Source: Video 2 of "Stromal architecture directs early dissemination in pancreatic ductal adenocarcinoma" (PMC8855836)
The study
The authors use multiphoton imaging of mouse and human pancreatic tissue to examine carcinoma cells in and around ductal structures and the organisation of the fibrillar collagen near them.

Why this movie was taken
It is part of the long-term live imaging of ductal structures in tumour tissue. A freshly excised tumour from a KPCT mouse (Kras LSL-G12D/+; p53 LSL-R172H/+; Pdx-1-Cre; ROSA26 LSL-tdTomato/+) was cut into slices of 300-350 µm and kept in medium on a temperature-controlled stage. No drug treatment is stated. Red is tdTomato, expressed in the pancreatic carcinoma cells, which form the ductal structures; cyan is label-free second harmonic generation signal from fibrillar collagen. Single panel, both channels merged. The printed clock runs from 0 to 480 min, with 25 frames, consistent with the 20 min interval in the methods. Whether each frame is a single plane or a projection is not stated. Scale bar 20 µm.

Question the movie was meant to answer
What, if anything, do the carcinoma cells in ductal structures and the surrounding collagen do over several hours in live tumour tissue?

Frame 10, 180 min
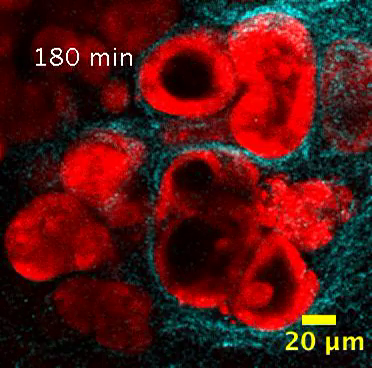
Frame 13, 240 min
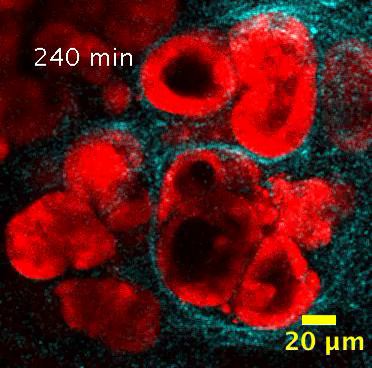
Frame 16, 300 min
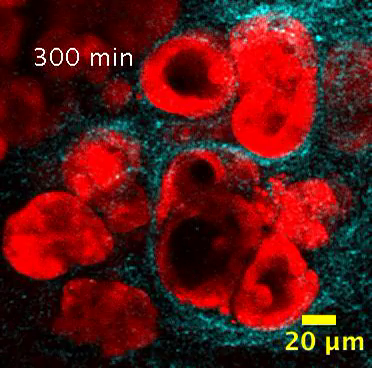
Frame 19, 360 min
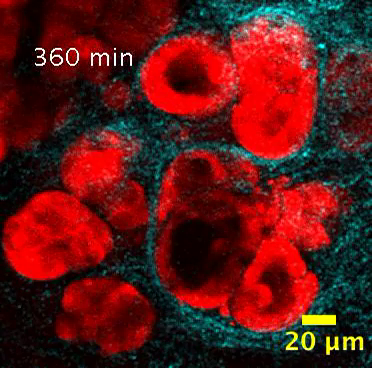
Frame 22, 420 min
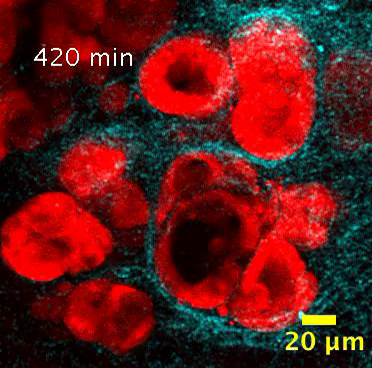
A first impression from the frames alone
Carcinoma tissue circulates within one duct while its outline stays put. Seen: from 240 to 360 min the dark pockets and bright patches on several sides of this duct shift in the same rotational sense (counterclockwise as viewed), at the roughly 2-5 µm/h recorded in the notes, while the outer contour barely moves. Neighbouring ducts show no matching turn. Known: coupled epithelial cells in confined acini can rotate together. Inference: carcinoma cells that have lost normal p53 and Kras control may still move as a coupled sheet along the duct wall, so motility is turned into circulation instead of exit. Main rival: a twisted lumen passing through the plane as the tissue drifts in depth.

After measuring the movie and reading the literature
One tumour duct turns slightly inside its outline
For about two hours, the patterned contents of one of seven measured ducts in a live mouse pancreatic tumour slice shift counterclockwise by roughly 12-14 degrees inside a nearly still outline; the authors published this same movie as an example of rotating ducts.

Two tests that would settle this could not be run: a z-stack from one time point, and tracked nuclei. What follows is movement of pattern in one image plane or projection.

A tumour duct is a closed epithelial tube in a collagen sleeve. In culture, such closed epithelia can turn as a unit. Does one duct in this slice do so between 240 and 360 min?

In 1 of 7 measured ducts, yes, modestly. In the lower-left heart-shaped duct, patches along the top move left while those on the right move up. Optical flow gives -12.0° (counterclockwise) over frames 13-19, 6 of 6 steps alike, while the six other ducts give -1.3 to +2.5°; known rotations are recovered. Patch tracking gives a median of -13.8° from 25 tracks, about 18 clearly counterclockwise and 1 clockwise. All eight sectors share the sense, though the lower-left one barely moves and is partly saturated. Speed is about 2-5 µm/h and the outline shifts about 1.5 px. The first reader's observation holds.

Several results narrow it. Rotation explains a fifth of the flow variance, and the duct turns back by +5.1° in frames 19-25. 'Circulates' overstates this. Nor is it alone through the whole movie: the duct below, which changes shape, gives -10.2° in frames 19-25. Ring kymographs gave similar shifts in parts of two other ducts.

Cell movement is the better reading, since brightening continues at a similar rate while the turn changes sign. But this duct brightens fourfold over the movie and other lumina close, so a twisted lumen sliding through the plane remains possible. Coupling between cells is untested, and so is any role of Kras or p53 in replacing exit with circulation.

There is no clear repeat in four further movies. Slow sums of 11-16° occur in movies 3 and 4, and a larger one in movie 5 comes from a structure that deforms and splits.

The source paper already reports it: its text describes rotational movement of the epithelium, calls it coherent angular motion and cites this very video, as does the legend. Figure 3 does not show it. Outside the paper, the nearest result is pancreas organoids in culture, one rotating beside a still one.

What is left as new is a number, a sense and a duration for one duct in one movie. The finding scores low.

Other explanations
1. Twisted lumen or oblique wall passing through the plane as tissue shifts in depth (about 28%). For: this duct brightens about fourfold over the movie, several lumina close, and collagen signal spreads over the upper-right duct. Against: brightening is similar in frames 13-19 (152 to 179) and 19-25 (179 to 201), yet the turn changes sign; several ducts whose sections also change show no turn in the window. Not excluded.
2. Local rearrangement, division or shuffling that sums to a turn (about 10%). For: low R2, uneven sectors, and turns of either sign in the deforming duct below. Against: 8 of 8 sectors share one sense.
3. Stage rotation or whole-field drift (<1%). Against: most ducts are still.
4. Flow-method artefact or saturation (about 1%). Against: synthetic controls pass and patch tracks agree.

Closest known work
Nearest: PMC8855836 (source, opened): same movie, same phenomenon, named by the authors; no number, direction or duct identity in what I read.
PMC7903752 (opened by passages): nearest outside the source. Tracked uniform rotation of the epithelial monolayer in pancreas and cholangiocarcinoma organoids, and one of two touching mouse pancreas organoids rotates while the other does not. Same organ and neighbour contrast; culture, not tumour slice.
PMC4686989 (opened by passages): model of coherent angular motion under confinement, including annular shapes and links to invasion on release; theory.
PMC10039078 (opened by passages): rotating spheroids with uneven speed round the equator; cites rotation of pancreas spheres. Tracked nuclei, in culture.
PMC9445099 and PMC11269295 (word search only): no match for rotation terms.
Left as new: only the measured size, sense and short duration in one duct.

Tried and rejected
Annulus kymographs with ring cross-correlation gave the same sign for this duct (-12 to -18° over frames 13-19) at 3° resolution, but similar values in places elsewhere: -15° at the inner ring of the centre lumen, fading to -3° at its outer ring, and -12° at the outer ring of the bottom-left duct. These weaken that method as support, so I rest on flow and patch tracks. Clockwise vortices below this duct (about +13°) were not kept as a second turning duct, because patch tracks there gave -4.1°. A check failed on a software argument and a check returned nothing; both were rerun in other form. No depth test was possible without z-stacks.

